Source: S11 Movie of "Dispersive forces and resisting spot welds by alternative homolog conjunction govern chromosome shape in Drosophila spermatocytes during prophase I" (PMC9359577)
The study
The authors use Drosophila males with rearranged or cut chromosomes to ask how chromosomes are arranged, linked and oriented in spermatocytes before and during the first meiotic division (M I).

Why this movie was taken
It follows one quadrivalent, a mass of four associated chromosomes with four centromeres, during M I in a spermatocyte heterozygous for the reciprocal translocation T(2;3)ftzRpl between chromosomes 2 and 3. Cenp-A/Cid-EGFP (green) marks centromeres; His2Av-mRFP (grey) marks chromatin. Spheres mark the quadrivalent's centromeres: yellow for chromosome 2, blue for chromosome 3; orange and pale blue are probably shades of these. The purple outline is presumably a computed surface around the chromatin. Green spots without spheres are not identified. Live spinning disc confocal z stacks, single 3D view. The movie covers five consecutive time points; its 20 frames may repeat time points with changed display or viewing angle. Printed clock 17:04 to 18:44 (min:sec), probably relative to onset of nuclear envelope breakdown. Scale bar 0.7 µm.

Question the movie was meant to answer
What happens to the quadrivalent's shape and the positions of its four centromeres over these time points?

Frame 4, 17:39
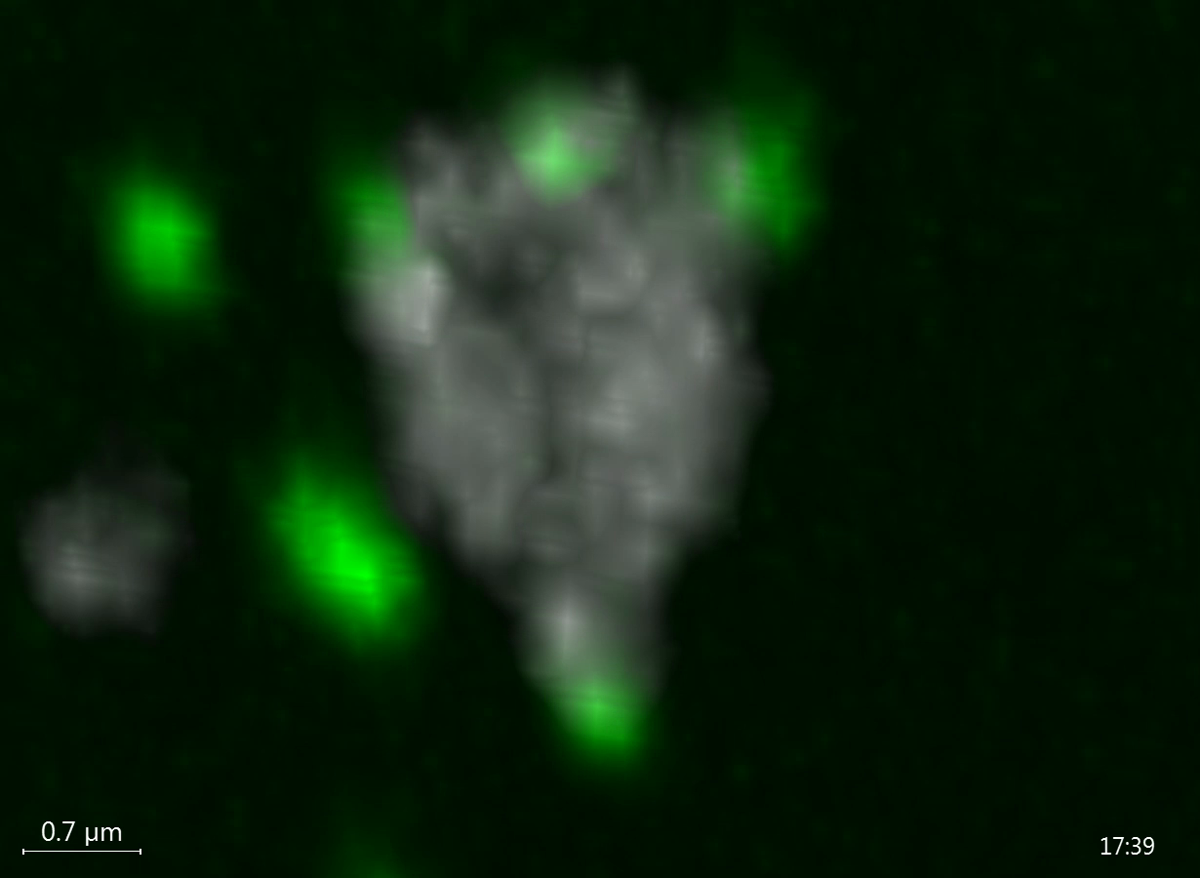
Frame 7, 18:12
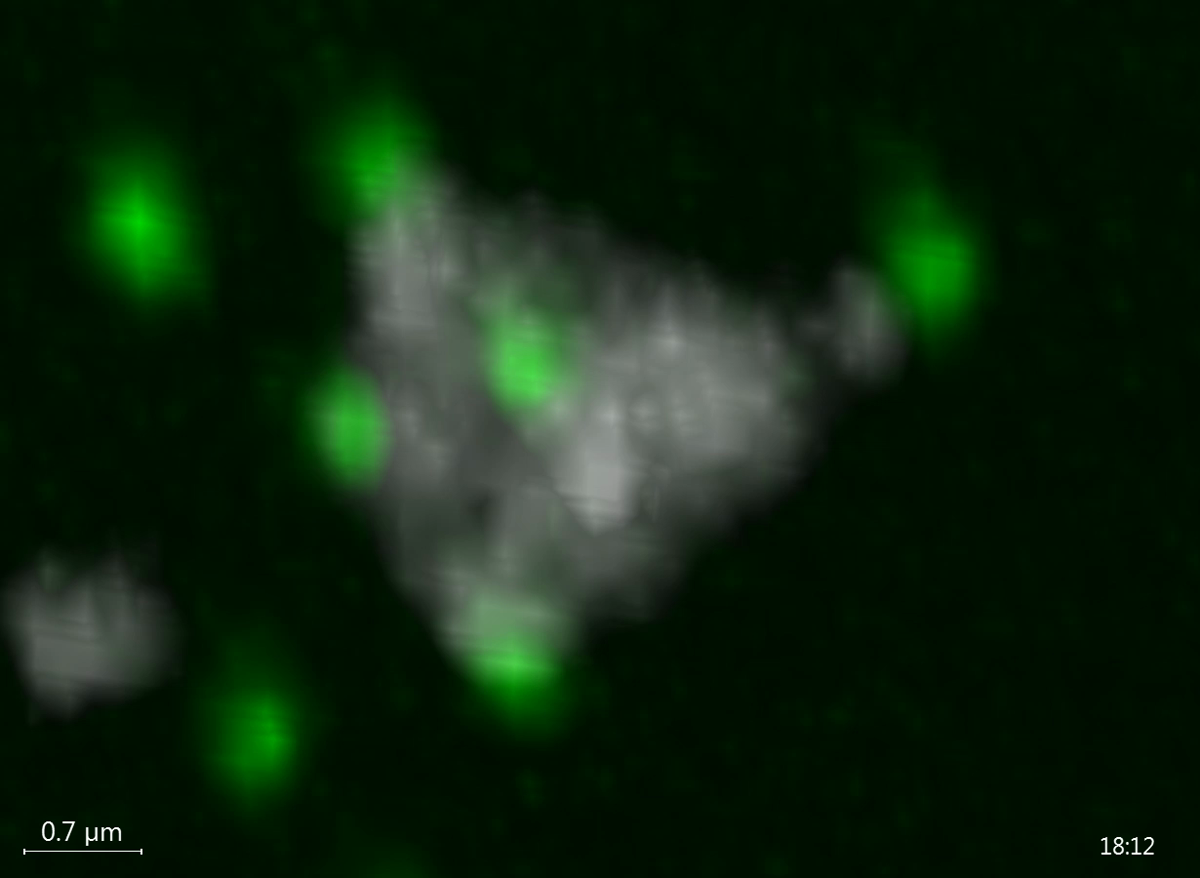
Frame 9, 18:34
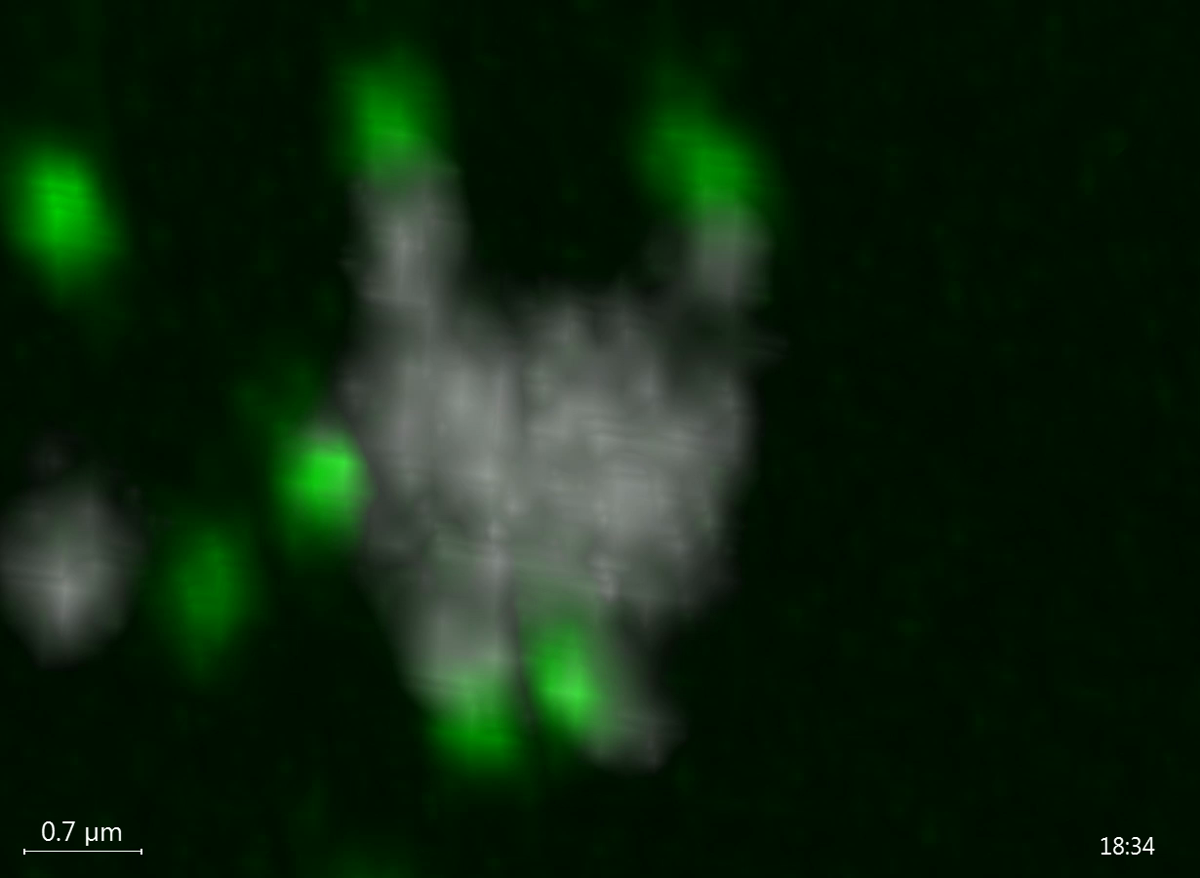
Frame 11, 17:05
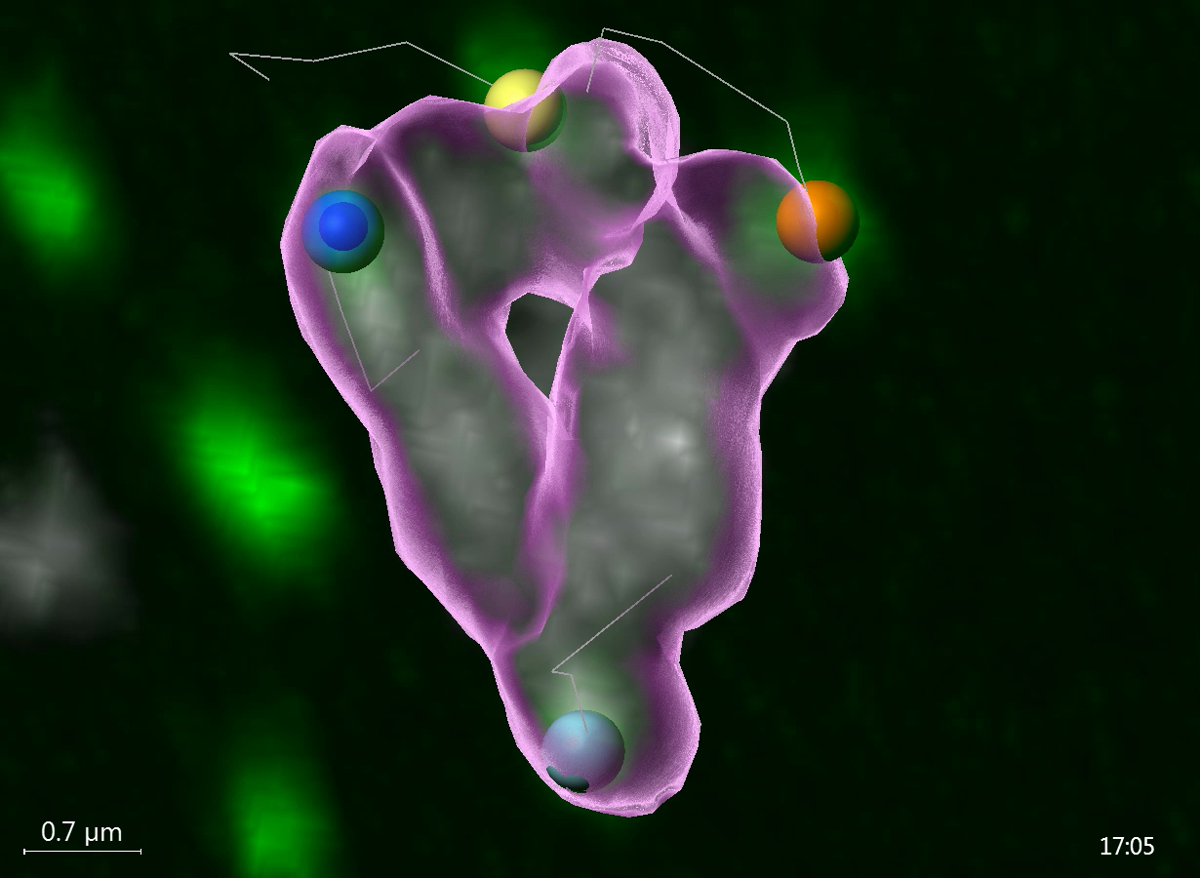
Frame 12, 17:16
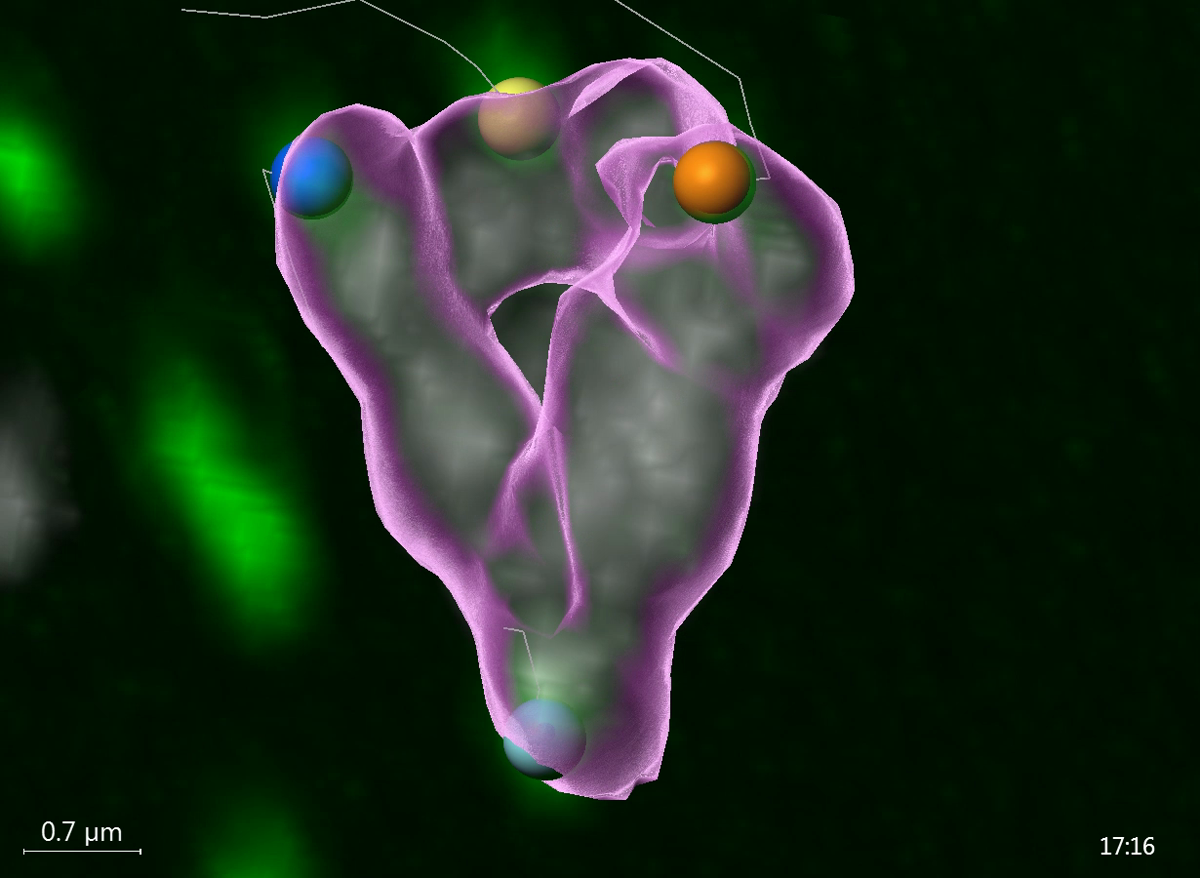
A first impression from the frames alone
A neighbouring Cid pair opens in the same 11 s interval in which chromosome 2 reorients. Seen: the unmarked pair stays within about 1.1 µm, often merged, from 17:04 to 18:01. At 18:12 one signal lies on the quadrivalent's flank and another about 1.8-1.9 µm away. The chromosome 2 centromere leaves the group in the same interval. The separate upper Cid spot and the small chromatin body move much less, which argues against rotation of the whole view. Afterwards the pair spacing is about 1.9, 0.9 and 1.8 µm, so it fluctuates. Inference: a second mono-oriented or loosely attached pair, perhaps chromosome 4 or the sex chromosomes, may be gaining opposed attachments at the same moment. A shared cause is possible, such as microtubule growth, a spindle shift or a moving bundle that catches both. Chance coincidence and mistaken spot identity remain real alternatives.

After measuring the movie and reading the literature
Neighbouring centromere pair opens as quadrivalent reorients
In one fly spermatocyte, a small neighbouring pair of centromeres swings into line and opens in the same 11 seconds in which a centromere of a four-chromosome ring starts to cross over; these are probably two ordinary attachment events close together, but a common cause could not be tested.

The tests that a shared cause would need, namely depth, labelled microtubules and tracks of all centromeres in many cells, could not be run. What follows rests on one event in one cell.

The event is real. Beside the quadrivalent, an unmarked pair of centromere signals is merged or at most about 1.0 um apart until 18:01. At 18:12 they are 1.91 um apart, one on the quadrivalent's flank and one below. In the same interval the chromosome 2 centromere starts its crossing with a 1.46 um step, after steps of no more than 0.47 um. A reference spot moved 0.18 um, so the view did not rotate. The pair also swung from 79 to 15 degrees off vertical, towards the final spindle axis. It then closed to 0.89 um and reopened, so stable attachment is not shown.

The pair is probably chromosome 4: it carries no visible chromatin, and the small grey body lies between two other spots that I take for X and Y. This is inference. The pair's summed signal fell by about 19%, so exchange with a spot from depth is unlikely but not excluded.

Does the timing mean anything? In S8, the only other cell where I could judge it, a chromosome 4 centromere separates near frame 184 and the yellow centromere crosses at 194, about 112 s later. That is 0 of 1 for the same interval. Some measurements point the other way. S8 frame 184 also has a quadrivalent centromere step over 0.7 um relative to the others. In S9 one chromosome 4 opening falls with a 0.55 um quadrivalent change, and the two step sizes covary (r 0.40, n 109). Rotation of the whole group in a flat projection could produce that, and X-Y steps showed no such relation, but I cannot dismiss it.

Source figure 5E shows the same moments, 11:07 to 11:52 after nuclear envelope breakdown, with the pair visible and unmentioned. PMC5957430 reports that bivalents in these cells attach within about ten minutes, starting about five minutes after breakdown, by sudden jumps that align them with the spindle. The pair's swing and opening fits such a jump at the expected time.

The observation is confirmed. That a second bivalent is moving towards opposed attachment is plausible and ordinary. A common cause is untested; I prefer two ordinary events falling close together in a crowded window, at about 0.65. Three-dimensional tracks of all eight centromeres in the authors' 10 s recordings would decide it.

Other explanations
1. Shared movement or local cause, such as a spindle shift or moving bundle (about 0.2). For: same interval here; S9 chr4 step covariation r 0.40 (n 109), 0.34 in frames 140-200 (n 21, p 0.07), 0.28 in frames 200-330 (n 88); movement coincidences at S8 frame 184 and S9 frame 177. Against: whole-cell rotation in projection would give the same covariation; X-Y steps against quadrivalent change gave nothing in S8 (r 0.13, p 0.10, n 125) or S9 (r 0.03, p 0.27, n 104, some wrong matches); the upper spot barely moved in the critical interval; S8 frame 184 is not among the twelve largest quadrivalent shape changes.
2. Spot exchange: a spot arrives from depth while the pair stays merged (about 0.1). For: moves up to 1.08 um, 19% signal change, 2D view. Against: signal is divided between two spots; edge spot persists.
3. Opening only in projection (about 0.05 alone, may contribute). For: spacing already varied from merged to 1.02 um and returned to 0.89. Against: reference spots did not rotate in that interval.
4. View rotation, drift or display artefact: argued against by the reference spots.

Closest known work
PMC5957430 (opened) is nearest: all kinetochores tracked in Drosophila spermatocytes; sudden jumps align bivalents with the spindle, partner distance increases at bi-orientation, prometaphase B lasts 9.75 +/- 3 min, chr4 spacing about half that of others, one re-orientation event in each of five cells. Same: kind of event and stage. Differs: normal chromosomes; no test of coincidence between bivalents in the parts read. 
PMC9359577 (source, opened): same cell, quadrivalent only.
PMC7117910 (abstract only): neighbour kinetochore fibres in mammalian spindles are not tightly coupled. 
Left as new: one same-interval coincidence beside a reorienting quadrivalent, without a tested cause.

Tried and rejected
A sphere-colour tracker failed at first (no output) and was rerun. It finds a visible case: the S8 yellow crossing is its largest step (2.36 um at frame 194). X-Y steps showed no correlation with quadrivalent change in S8 or S9, but two S9 X-Y jumps (from 0.06-0.07 um) are wrong matches. S8 chr4 could not be tracked automatically (0 usable frames) and was timed by eye. S9 chr4 steps did correlate, against a pure chance reading. S13 was viewed but not scored. No formal probability for the coincidence was calculated, because the excerpt was chosen around the reorientation.

